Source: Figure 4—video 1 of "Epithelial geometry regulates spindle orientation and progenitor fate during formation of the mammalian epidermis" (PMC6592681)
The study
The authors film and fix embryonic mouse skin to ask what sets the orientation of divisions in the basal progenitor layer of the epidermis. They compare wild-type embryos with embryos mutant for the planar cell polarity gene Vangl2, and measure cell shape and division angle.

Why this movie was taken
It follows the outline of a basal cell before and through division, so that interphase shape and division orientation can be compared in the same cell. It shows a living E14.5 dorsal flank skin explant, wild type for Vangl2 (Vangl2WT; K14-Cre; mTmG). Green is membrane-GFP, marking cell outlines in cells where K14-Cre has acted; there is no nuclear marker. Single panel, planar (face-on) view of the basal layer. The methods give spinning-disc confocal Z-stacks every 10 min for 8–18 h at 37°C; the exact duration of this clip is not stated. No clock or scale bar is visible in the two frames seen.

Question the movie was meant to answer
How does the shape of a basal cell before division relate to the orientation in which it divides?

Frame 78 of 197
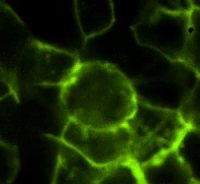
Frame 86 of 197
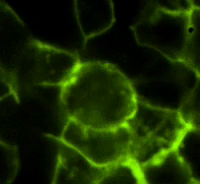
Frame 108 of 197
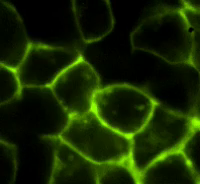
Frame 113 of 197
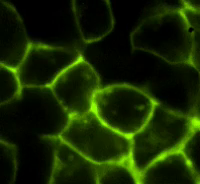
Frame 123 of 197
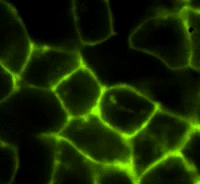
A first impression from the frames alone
The first daughter seems to overlap its squarish neighbour during cytokinesis, then drops back into the plane. Seen: at frame 95 the first daughter looks two-lobed. A hazier, brighter part lies on the squarish cell's side and a darker part on the other, divided by a faint line that continues the squarish cell's lower border. At frame 108 the daughter has a single outline, with a crisp border against that cell. Inference: the anaphase cell may have pushed one daughter partly over or under the neighbour, so a division called planar could pass through a brief tilt that the sheet corrects within about one stack interval. The notes record only lumpy membranes here. A large bleb, or a neighbour membrane sloping through focus, could look the same.

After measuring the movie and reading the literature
A new daughter cell may briefly overlap its neighbour
In one image of one dividing embryonic skin cell, a daughter looks half bright and half dark along a line continuing a neighbour's edge, most likely because the two cells overlap in depth; no side view of that moment exists to test this, and nothing shows that the division itself tilted, a behaviour already documented in this tissue.

What cannot be tested comes first. Whether one cell lies over another at cytokinesis needs a side view of that moment, and the stack is not supplied. The feature appears in one of one division and one of 13 captures; frames 93-107 are the same image repeated. None of the three other movies can show it.

What is seen is clear. One daughter has a bright upper lobe and a lower lobe less than half as bright (58 against 25). They meet at a brightness step with only a weak ridge. For 18 pixels the step continues the lower border of the squarish neighbour within 1.3 pixels, then runs up to 4 pixels below it near the furrow. A step this large and this clean was found in none of 16,584 overlapping placements in the mother, the sister, later daughters and the squarish cell, but in 2 of 1,356 in the hazy bottom cell of the same image. Some weaker steps in the mother are cleaner. The contrast alone therefore proves little; its alignment with the neighbour's border is the main evidence.

The squarish neighbour carries the membrane label and the cell beside it does not. A daughter overlapping both would look bright above the first and dark above the second, with the change at their shared border. The excess is more than the neighbour's cytoplasm could add. I infer a sloping, overlapping interface, at about 60%. A re-forming nucleus, a large bleb or soft focus remain possible. Measured contact widths gave no support for a sloping contact already at metaphase.

The reader's further step, a tilted division corrected by the sheet, is not shown. Overlap with a neighbour does not give the relative height of the daughters. The daughter also does not simply drop back: it holds 77, 59 and 52% of the bright-lobe area over the next three captures. It gives up ground sooner to the unlabelled cell than to the squarish one, so the retreat is gradual and not specific to the supposed overlap.

Figure 4G shows the daughters side by side in depth, but by eye it uses the following capture. The other figures opened show no cytokinesis of this cell. The passages read report rotation before chromatid separation, not overlap. Lough and colleagues already measured oblique telophase corrected to planar in this reporter at this age, with 47% of 78 cells starting obliquely. What is left is one possible overlap in one image, of low interest without the original stack.

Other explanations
1. Internal contrast (about 20%): dark lobe is chromatin or re-forming nucleus, bright lobe membrane-rich cytoplasm. For: the sister has a darker centre too; its strongest step (30 counts) is as large. Against: collinearity with the neighbour's border would be coincidence. Untestable without a nuclear marker.
2. Bleb or fold of the daughter alone (about 10%). For: small blebs on the sister, lumpy membranes. Against: the lobe is 701 of 1,713 hand-drawn px, 41%.
3. Focus change or overlying suprabasal membrane (about 10%). For: focus is soft at captures 5-7 (gradient ratio 1.03-1.12 against 1.49 at capture 8), and haze elsewhere in capture 7 gives 2 similar steps. Against: does not by itself predict collinearity.
4. Truly oblique division later corrected (about 15%; can coexist with the best explanation). For: 47% of 78 E14.5 wild-type cells entered telophase obliquely in the same reporter (PMC6959978). Against: both daughters are cut by the same plane at similar size; height:width 0.8; Fig. 4G XZ shows them side by side, though probably at the next capture.

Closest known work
Nearest: PMC6959978 (Lough et al., eLife 2019; opened at passages). In E16.5 and E14.5 K14-Cre; mTmG explants, oblique anaphase orientations correct, generally within 30 min; at E14.5, 47% of 78 cells entered telophase obliquely and the vast majority of these kept a basal endfoot and became planar within 1 h. Same: tissue, age, reporter, and the inferred tilt-then-correct behaviour. Differs: it measures division angle in side view; the passages read do not describe a daughter's footprint overlapping a named neighbour. What is left as new is only that possible overlap, in one snapshot.
PMC4696517 (abstract only): confined mitotic MDCK cells push out of confinement and both daughters return.
PMC6592681 (source, opened): rotation before separation only.

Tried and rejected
Side view of capture 7: impossible, no Z-stack. First step scan was misread: it reported the CNR at the largest step, not the largest CNR; redone in a check, and the result is weaker. First ownership figures (74% and 48%) ignored drift; replaced by a check. Radial contact widths around the mother were noisy (4-14.5 px) and did not separate the squarish contact from others, so an early sloping contact at metaphase is not supported by measurement. Watershed at capture 5 leaked (squarish area 3,670 px) and was dropped; the lobes of capture 7 were hand-drawn. Simple addition of squarish cytoplasm was rejected (14 counts available, 33 needed).

